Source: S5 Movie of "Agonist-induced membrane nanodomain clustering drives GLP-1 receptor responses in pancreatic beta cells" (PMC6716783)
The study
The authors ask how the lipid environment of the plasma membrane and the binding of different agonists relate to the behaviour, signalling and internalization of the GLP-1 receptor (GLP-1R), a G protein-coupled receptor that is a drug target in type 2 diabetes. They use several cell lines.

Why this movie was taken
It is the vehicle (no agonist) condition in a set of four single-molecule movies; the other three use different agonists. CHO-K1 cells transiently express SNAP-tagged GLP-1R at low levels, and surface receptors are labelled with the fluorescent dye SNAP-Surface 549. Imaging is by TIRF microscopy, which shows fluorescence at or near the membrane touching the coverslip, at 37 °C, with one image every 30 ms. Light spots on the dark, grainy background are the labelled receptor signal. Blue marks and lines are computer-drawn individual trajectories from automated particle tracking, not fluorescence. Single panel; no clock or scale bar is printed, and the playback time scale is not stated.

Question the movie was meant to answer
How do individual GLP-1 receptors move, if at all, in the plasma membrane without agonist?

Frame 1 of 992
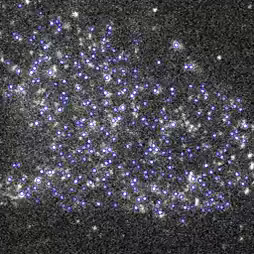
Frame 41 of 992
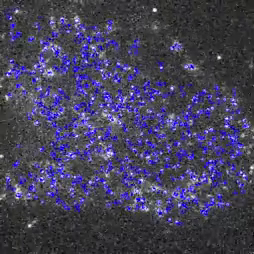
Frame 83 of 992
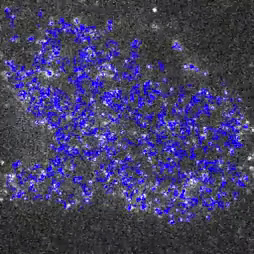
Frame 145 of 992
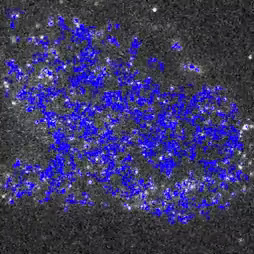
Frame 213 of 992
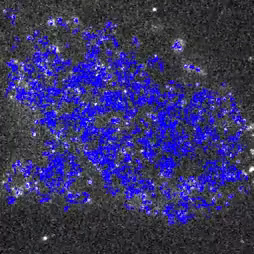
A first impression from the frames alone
One membrane site may keep extra GLP-1R through the whole 30 s. The patch is among the brightest membrane in frames 1-83 and again from about frame 793 to the end. In between, the same site often shows as a track-poor gap with haze or bright spots (frames 199-283, 368, 736-764), so it may never have gone. Short tracks curl inside it and the spots rearrange, so receptors probably exchange through a fixed site. A long-lived clathrin plaque, a caveolar or cholesterol-rich domain, a near-membrane endosome or closer glass contact are all possible. Without agonist, a lasting retention site bears directly on how membrane lipids organise resting receptors. Its cause is a guess.

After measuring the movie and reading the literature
Receptor glow at one spot fluctuates, cause unknown
In one unstimulated cell, one small area of labelled GLP-1 receptor was bright at the start, dimmed to a weak haze and became bright again in the last six seconds, but the drawn tracking lines hide its centre for about eight seconds and nothing shows whether it is membrane or a structure just beneath.

The movie shows resting GLP-1 receptors on the lower surface of one CHO cell, under drawn tracking lines. The first reader asked whether one hazy patch keeps extra receptors for the whole movie. This is 1 site in 1 cell. Three things the claim needs could not be tested: receptor exchange, whether the patch is membrane or something beneath it, and the brightness of its centre in frames 513-768, which the lines cover completely.

Both bright episodes are real. The site (x 112, y 118) outranks essentially all comparable positions in frames 1-59 and again after about frame 800. The late patch is a broad cloud, about 126 grey levels at its centre against 58 around it, and it fades somewhat by the end. Brightness off the cell does not change when it appears.

Between them the answer is mixed. Corrected for bleaching, the local excess drops from 1.46 to 0.38 of the surrounding cell signal by frames 151-199, recovers to 0.95 in 201-249, and is 0.70 in 351-399; late values are 2.2-3.05. A patch of late strength would have been detected in frames 121-299, because the same pixels read about 0.95-0.99 later and only 0.29-0.46 then. Against the whole cell the weak middle signal is unremarkable in most windows (83-95.5th percentile before frame 700). Against nearby membrane it stands out more (91.5-99.5th). So the strong patch did fade, but the site was not plainly at background. After frame 500 only edge pixels remain, and these would have missed even the early bright patch.

The reappearance is also less sudden than it looks: tracks over the site begin to vanish at 795 and a large block is erased at 807. Edge pixels were bright in 701-779, though not in 781-793.

I lean towards a stationary structure near the membrane, such as endosomes moving in depth, at about 35%; two unrelated events come next at about 30%. A lasting membrane retention site, at 20%, has no specific support. The coincidence in position is uncommon (1-2% of cell area) but was noticed after viewing.

Sister movies do not settle it: there is no second vehicle movie, and my automated search failed its positive control. The paper's Fig 6 gives one snapshot and pooled diffusion curves and does not discuss the patch. Repeated receptor events at one spot are known in neurons. What remains new is one ambiguous example, and I score it low.

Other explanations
1. Two separate events at nearly the same place (early accumulation disperses, later vesicle arrival), about 30%. For: bleach-corrected excess falls 1.46 to 0.38 by 151-199, then 2.2-3.05 late. Against: weak local haze persists between; about 1-2% of cell area is as bright early, so coincidence is uncommon, though the site was picked after viewing.
2. One lasting membrane retention site (plaque, caveolar, cholesterol domain), about 20%. For: same place, persistent haze, and a bright core in 513-768 cannot be excluded. Against: readable fall in 121-199; no marker; exchange and dwell untested.
3. Post hoc coincidence plus overlay removal and uneven background haze, about 15%. For: overlay block erased at 807; whole-cell mid-movie ranks only 83-95.5% before frame 700. Against: late patch itself is rank 100%.
Closer glass contact fits the haze under readings 1-2 and is equally untested. Whole-field focus change is not supported by steady ring and off-cell levels.

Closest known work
Nearest: PMC4217495 (opened), TIRF of receptor exocytosis in neurons; persistent events, a fraction followed by a second event at the same location. Same: receptor signal recurring at one place. Differs: pH-sensitive tag, B2AR/GluR1/transferrin receptor, reported absent in heterologous systems. Left as new: only one ambiguous GLP-1R example in a resting CHO cell, mechanism untested.
PMC2731173 (opened): clathrin plaques lasting minutes and repeated pits at hot spots; clathrin imaged, not GPCR.
PMC9810740 (opened): resting GPCR trapping with filamin A, measured per trajectory; cites receptor-G protein hot spots (Sungkaworn 2017, not opened).
PMC6716783 (opened): same receptor and movie; small basal oligomers and agonist nanodomains, pooled statistics.
PMC5913239 (opened): GLP-1R internalization and recycling with agonists; no unliganded site dynamics in passages read.

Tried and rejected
My first reading, that the site fell to ordinary membrane and two separate events were most likely, was weakened by the bleach-corrected and local-control tests. Raw kymograph: blanked by overlay from about 450 to 800. Template without control positions: replaced by checks. Always-visible pixels: only at the edge. Automated bright-faint-bright search: failed its positive control. Drift check on an off-cell spot: lost track after frame 600. Local dwell and diffusion: not possible without raw data.

